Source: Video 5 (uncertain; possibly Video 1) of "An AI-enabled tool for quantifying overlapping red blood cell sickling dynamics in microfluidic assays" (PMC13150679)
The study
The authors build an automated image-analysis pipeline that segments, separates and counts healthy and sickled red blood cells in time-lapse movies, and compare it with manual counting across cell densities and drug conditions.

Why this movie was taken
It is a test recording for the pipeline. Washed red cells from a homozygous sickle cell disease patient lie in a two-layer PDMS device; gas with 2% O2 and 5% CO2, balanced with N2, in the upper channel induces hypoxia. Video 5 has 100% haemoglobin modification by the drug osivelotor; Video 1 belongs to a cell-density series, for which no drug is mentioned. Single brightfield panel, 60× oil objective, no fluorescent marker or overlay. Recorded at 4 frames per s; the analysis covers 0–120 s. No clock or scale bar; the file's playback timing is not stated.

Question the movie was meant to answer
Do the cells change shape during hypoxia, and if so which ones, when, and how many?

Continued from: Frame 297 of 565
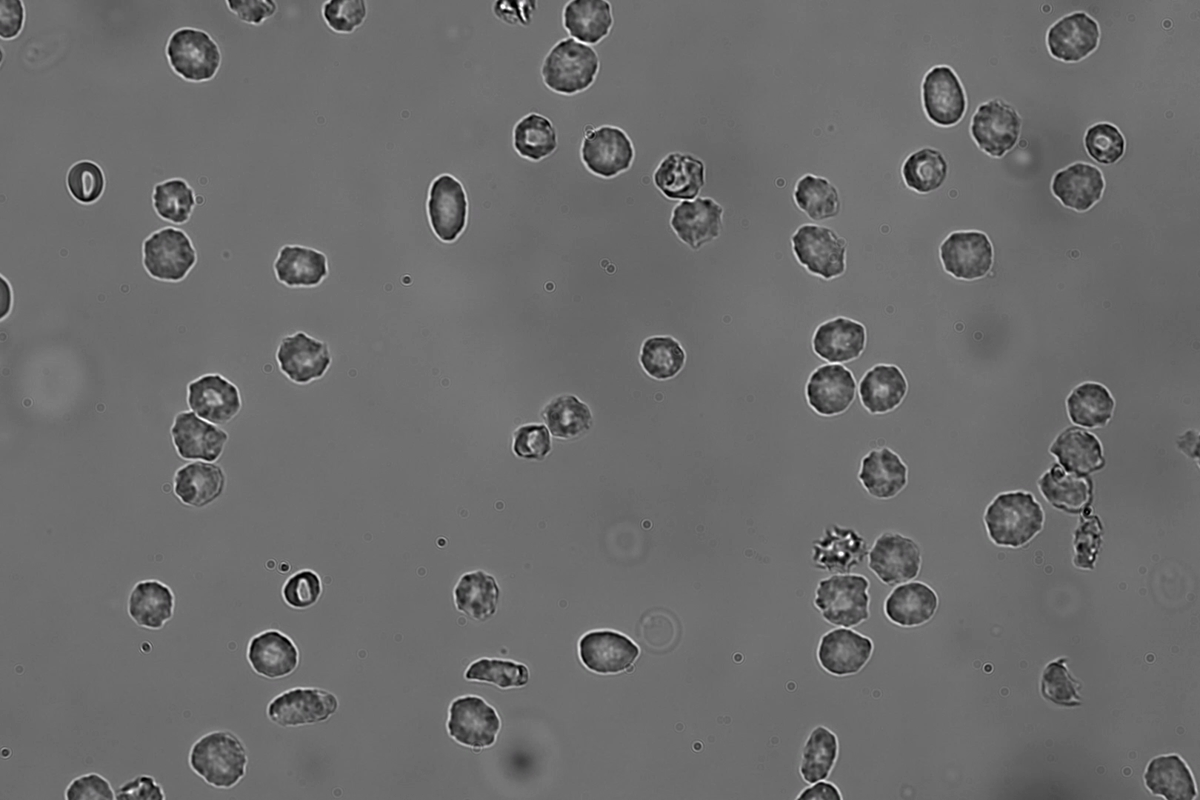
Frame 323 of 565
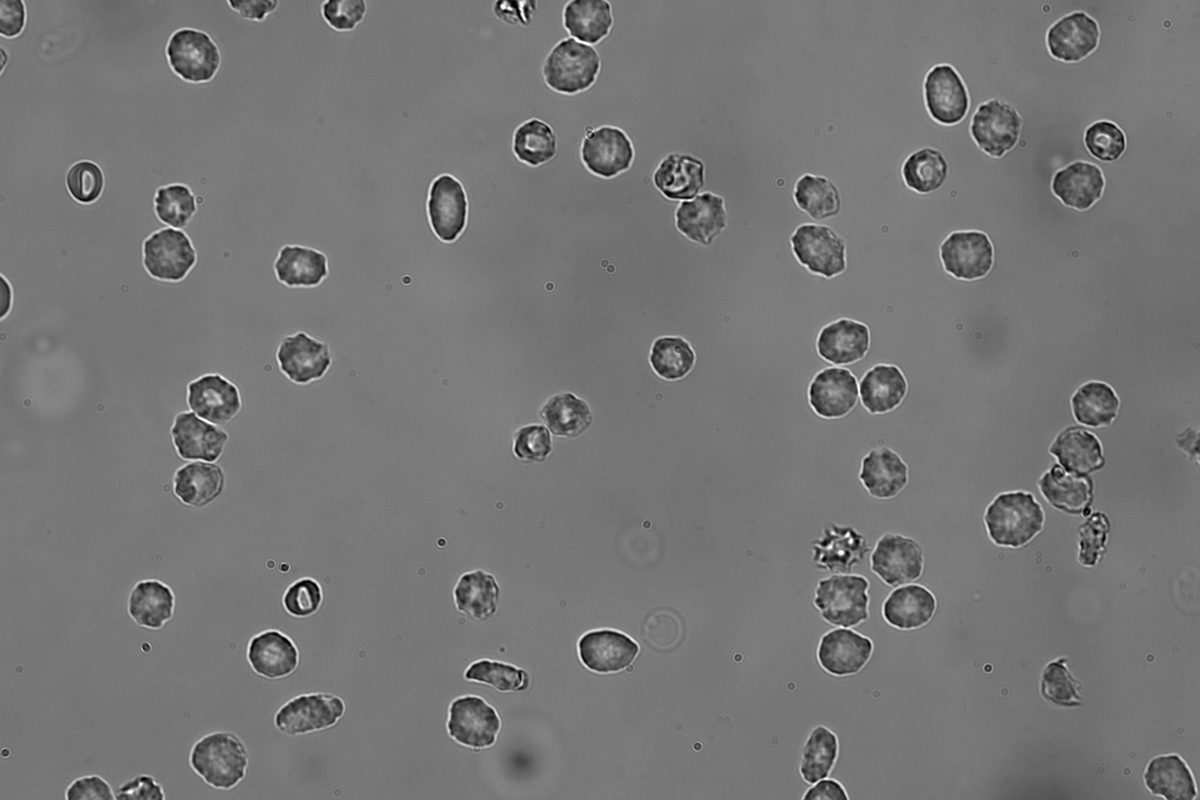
The sickled population remains locked in shape. Over 26 frames, about 6.5 s if none were dropped, no cell converts and no mottled cell relaxes. The isolated scalloped cell keeps its coarse patches and edge corners, and the tapered oval keeps its fine granularity inside a nearly smooth outline. About 45 s have now passed since frame 141, so further waiting adds little: sickling is essentially complete, and only the tall oval and one folded cup remain without a clear response.

Small movements continue. The smaller spiculated cell pivots beside the dark body on the creased pair without bending, and the long mottled cell below the early-turning disc drifts and tilts as a unit. Both behave like gelled bodies carried by weak flow, although that flow may be too gentle to bend even a soft cell.

The nearly transparent ring beside the tapered oval may be a red cell ghost that has lost its haemoglobin. If so, it could not sickle and should not count as a resistant cell.

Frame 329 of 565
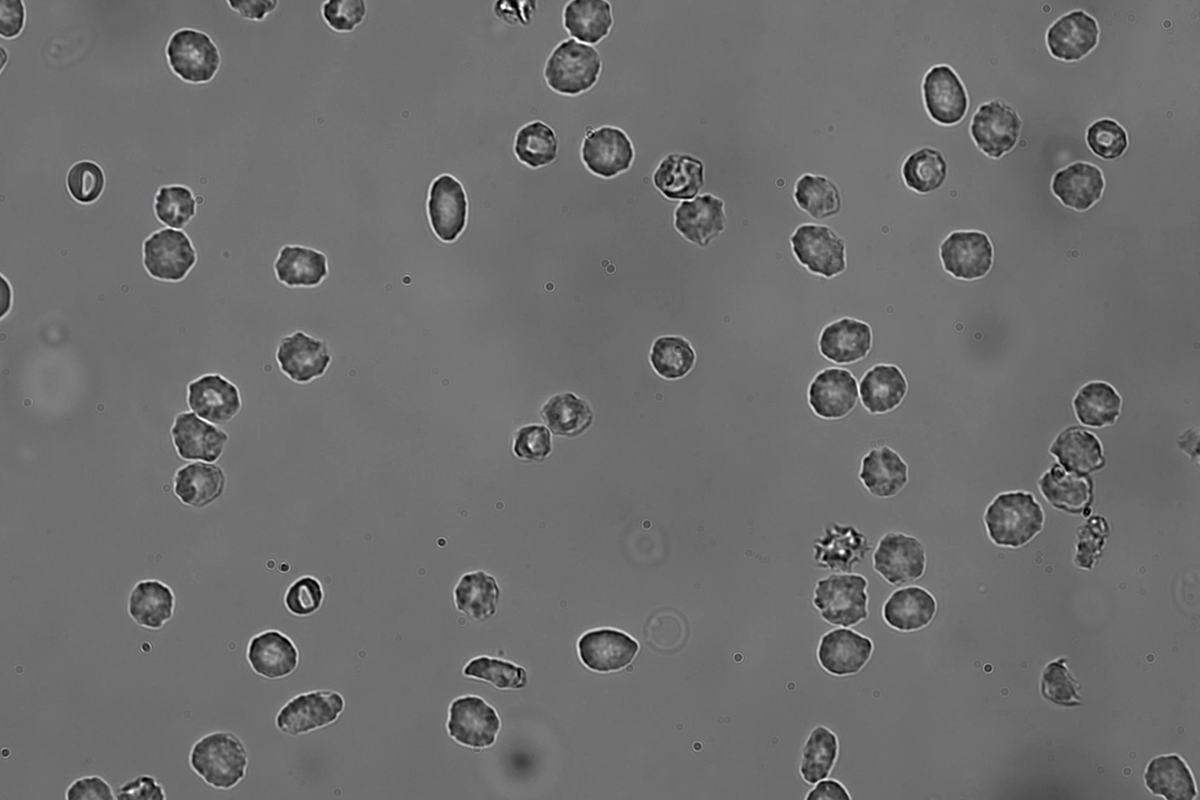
The plateau continues: over six frames, about 1.5 s if none were dropped, no cell sickles and no sickled cell relaxes. The mottled cells keep their corners and scallops, and the tilted and tapered ovals keep granular interiors within even outlines. Although this is longer than a typical conversion, almost no unconverted cells are left to turn, so it adds little about resistance.

Only positions change slightly. The upper cell of the loose trio shifts sideways with its outline intact, and the smaller spiculated cell below the creased pair turns a little. The small cupped cell near the lower-left disc shows a tilted pale centre, most simply explained by the cell rocking rather than by new polymer. The probable ghost beside the tapered oval stays faint and round, consistent with a membrane holding too little haemoglobin to gel.

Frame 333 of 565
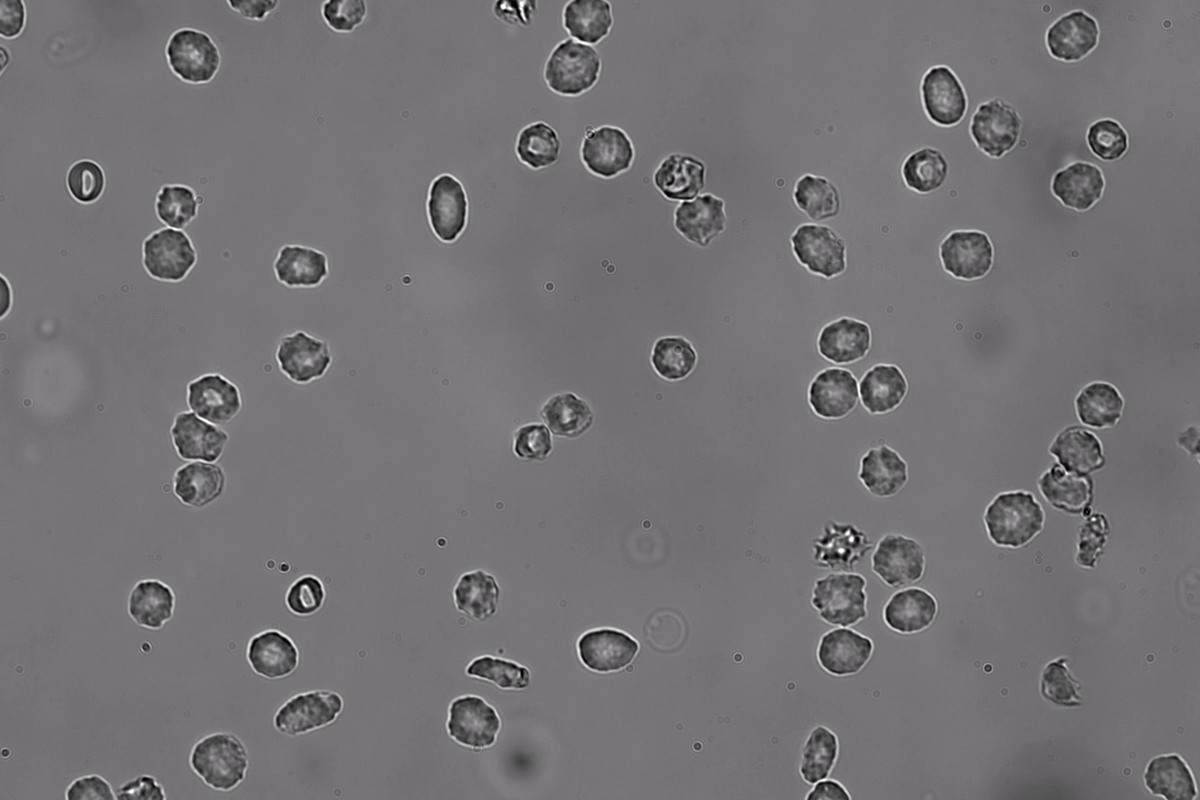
The sickled population stays locked: over these four frames, about 1 s if none were dropped, no cell converts and no mottled cell relaxes. In the touching trio, each cell keeps its own corners and patches, as expected if fibre gels still hold the membranes. The interval adds almost nothing about the few cells without a clear response. The slight tone change affects the empty background too and does not report haemoglobin's oxygen state.

The small cupped cell above the lower-left disc turns only slightly, and its pale centre keeps the straight-sided, angular form it took on during the sickling wave. That timing makes a concavity stiffened by polymer more likely than a fixed membrane fold alone, even though the cell's outline stays fairly smooth. The smaller spiculated cell drifts a little without changing its outline, again fitting passive movement of a loosely attached cell.

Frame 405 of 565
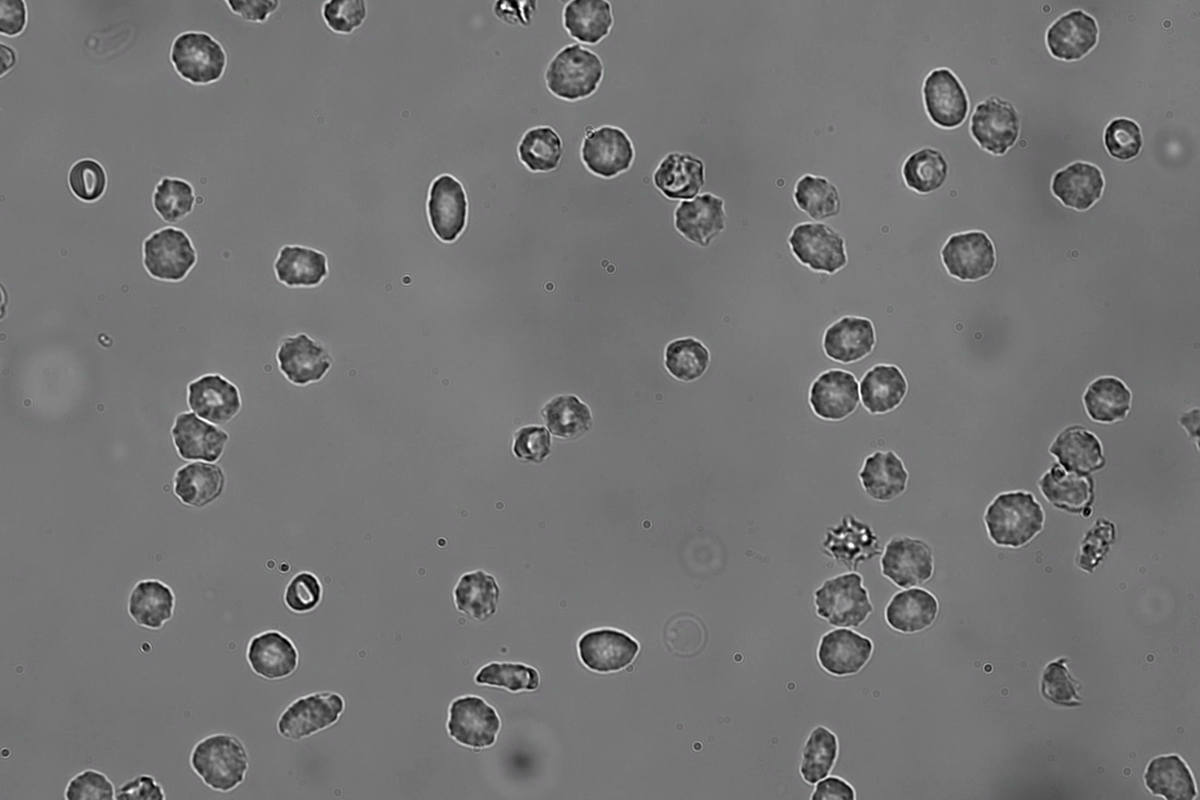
The sickled population stays gelled: over these 72 frames, about 18 s if none were dropped, no cell clearly sickles and no mottled cell relaxes. About 66 s have now passed without a definite conversion since frame 141. The tilted and tapered ovals keep granular interiors behind nearly smooth outlines, which favours polymer that barely distorts the edge over resistance. For the tall oval and folded cup, slow nucleation alone becomes a weaker explanation; high fetal haemoglobin, or polymer that adds no visible texture, remains possible.

Loosely held cells keep separating and turning. By frame 405 the smaller spiculated cell has come away from the dark body on the creased pair and tilted, and the small mottled cell on the left has parted from its larger partner, so neither contact was firm adhesion. The scalloped cell under the larger spiculated one shows a more pointed corner, but it also turns, so new fibre growth is uncertain.

The probable ghost drifts the same way as several loose cells, consistent with weak flow. Near the upper-left edge, a second faint outline, now elongated, may be another ghost.

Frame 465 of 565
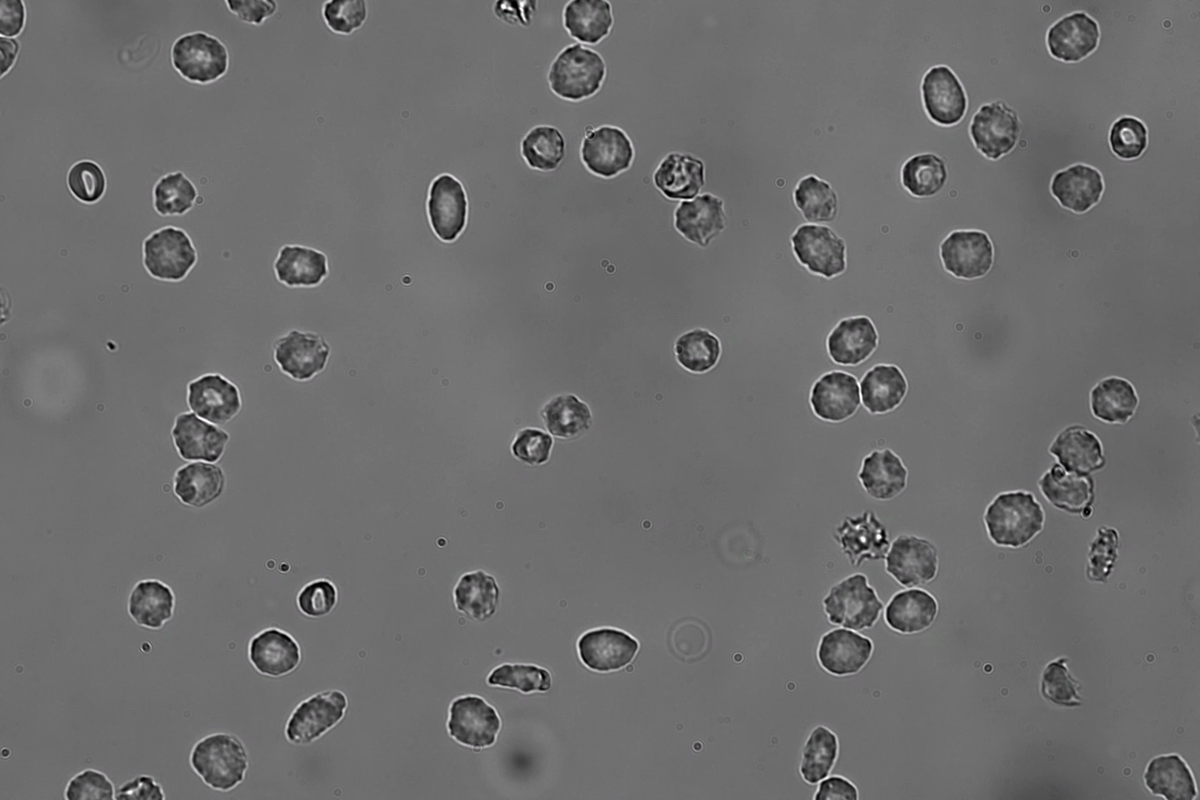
The sickled cells remain gelled: over these 60 frames, about 15 s if none were dropped, no cell clearly sickles and no mottled cell relaxes. Roughly 81 s have now passed since frame 141 without a definite conversion, so counts should be stable here. They would still depend on the criterion: the tilted and tapered ovals count as sickled by their granular interiors but hardly by outline.

Loose cells keep drifting and turning. The larger spiculated cell moves toward its mottled neighbour and rotates, carrying stiff-looking spikes with it. The scalloped cell below it also turns, with its corners largely preserved, which favours rotation over new fibre growth for the sharper point noted earlier. The small cupped cell near the lower-left disc rolls, yet its pale slit keeps straight sides, supporting a stiffened concavity or fixed fold rather than a passing optical effect.

The second faint outline, near the upper-left edge, drifts and becomes rounder, as a tumbling, haemoglobin-poor ghost might.

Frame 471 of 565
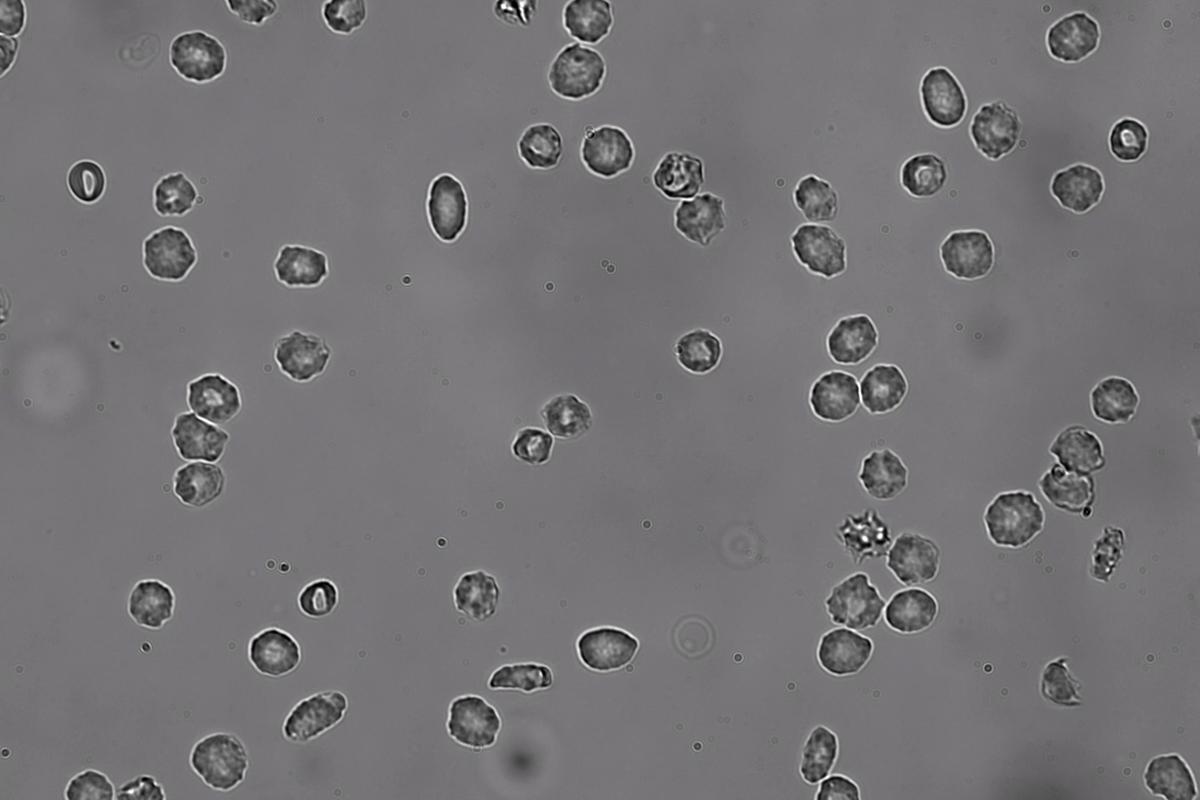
The sickled population stays gelled: over these six frames, about 1.5 s if none were dropped, no cell converts and no mottled cell relaxes. Since nearly all cells had turned long before, the interval says almost nothing new about the few without a clear response. If frame 1 is time zero, though, this is about 118 s, close to the end of the 120 s analysis window. A count taken here would therefore record the plateau reached well before, not a population still sickling.

The larger spiculated cell and the scalloped cell below it shift slightly, keeping their spikes and corners, and the smaller spiculated cell below the creased pair tilts a little. Both probable ghosts drift the same way, as weak flow would carry them. The one near the upper-left edge now looks indented, perhaps because a haemoglobin-poor membrane is folding or tilting. The slight tone change includes the empty background, so it does not report oxygenation.

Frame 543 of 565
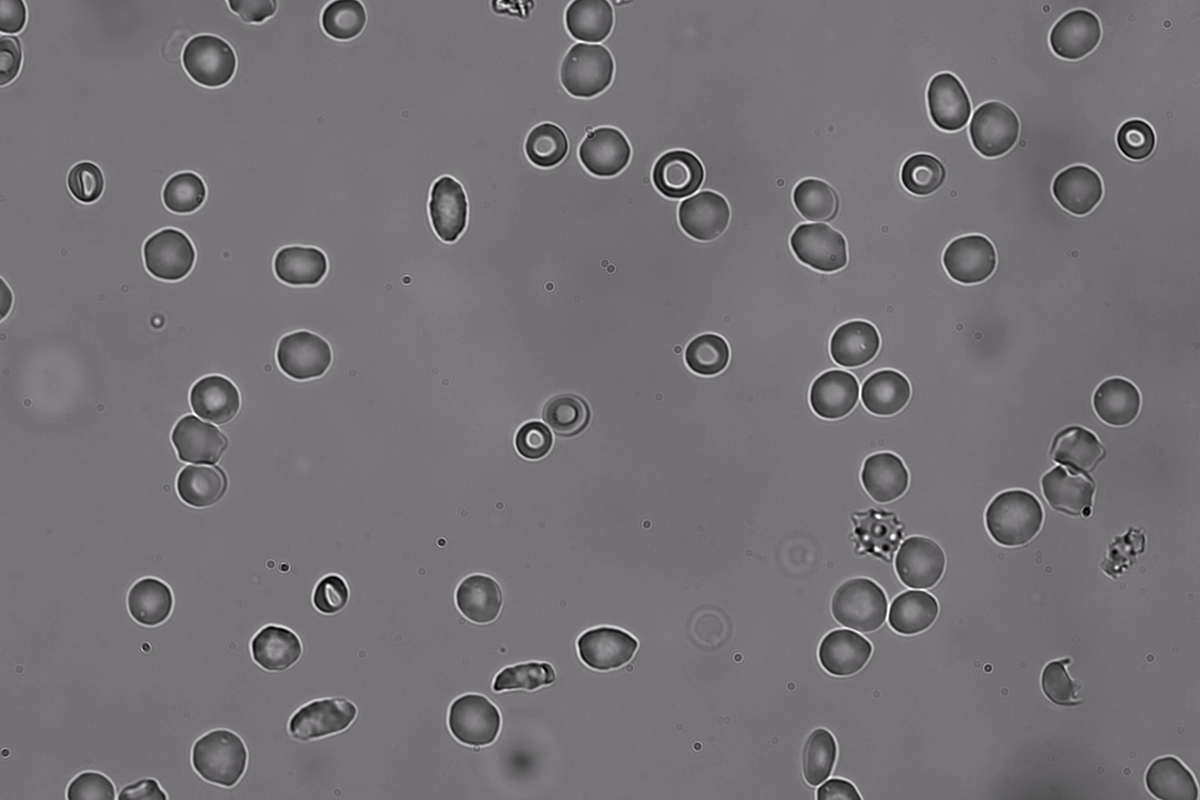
Haemoglobin S fibres are evidently melting, and the population is unsickling. Scalloped, mottled cells still hold their shape at frame 495, about 124 s if frame 1 is time zero. Timed cells reach half-recovery around frame 506 (126 s), the middle half of them within about 1 s, and most are smooth discs by frame 510. Reoxygenation is the likely cause, though the gas change is not marked; a similar assay switched from 120 s of sickling to 30 s of unsickling (PMC11008125). Recovery is more synchronous than sickling, as expected because melting needs no random nucleation step. The spectrin skeleton then restores the disc.

The last to recover were among the first to sickle. The tilted oval clears by about frame 514 and the tapered oval by about 526; the elongated cell clears gradually after 519, and the early-turning disc below the cup is still slightly angular. Cells rich in haemoglobin S would probably nucleate soonest and need the most oxygen before their fibres melt.

The creased pair regain their flat faces and folds, the notched cell its smooth crescent, and the spiculated cells their knobs, separating fixed membrane damage from reversible gel. The tall oval looks as before.

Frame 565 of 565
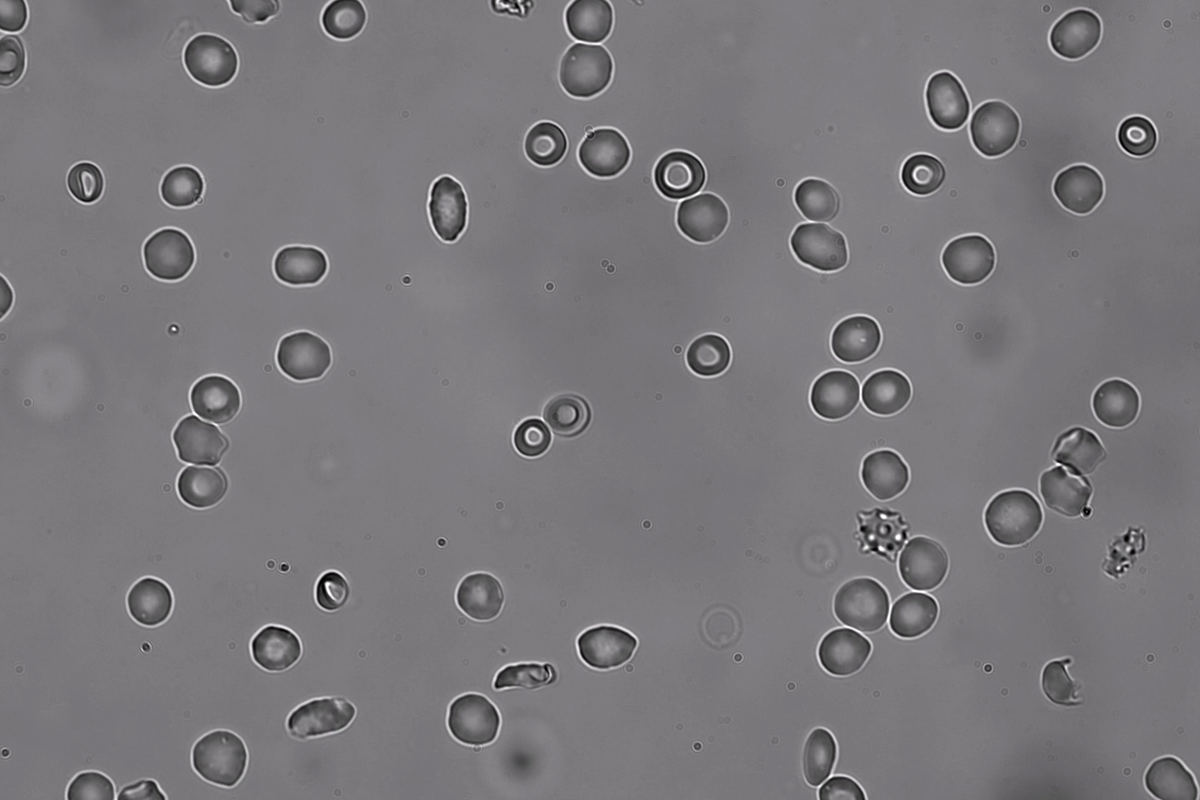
The unsickled state is stable: over these 22 frames, about 5.5 s if none were dropped, no recovered disc becomes mottled again. The touching trio keep smooth rims and even interiors, although one cell shifts slightly away from its partners. The slowest cells are still finishing: the elongated mottled cell fades toward an even interior and the early-turning disc above it loses some of its remaining corners. Haemoglobin S is probably now largely dissolved in most cells, leaving the spectrin skeleton to set their shape; short polymers could still escape brightfield.

What remains abnormal is therefore a useful residue, and much of it matches the opening frame. The creased pair keep their folds, the notched cell its gap, the spiculated cells their spikes, the tall oval its rough edge, and the bent, elongated cell its patches. Remodelled membrane or dehydration probably explains most of this, though slow-melting fibres in dense cells remain possible.

The ghosts drift slightly without gaining contents. Overall, hypoxic sickling was widespread but mostly reversible here, so shape at one time cannot identify permanently damaged cells.

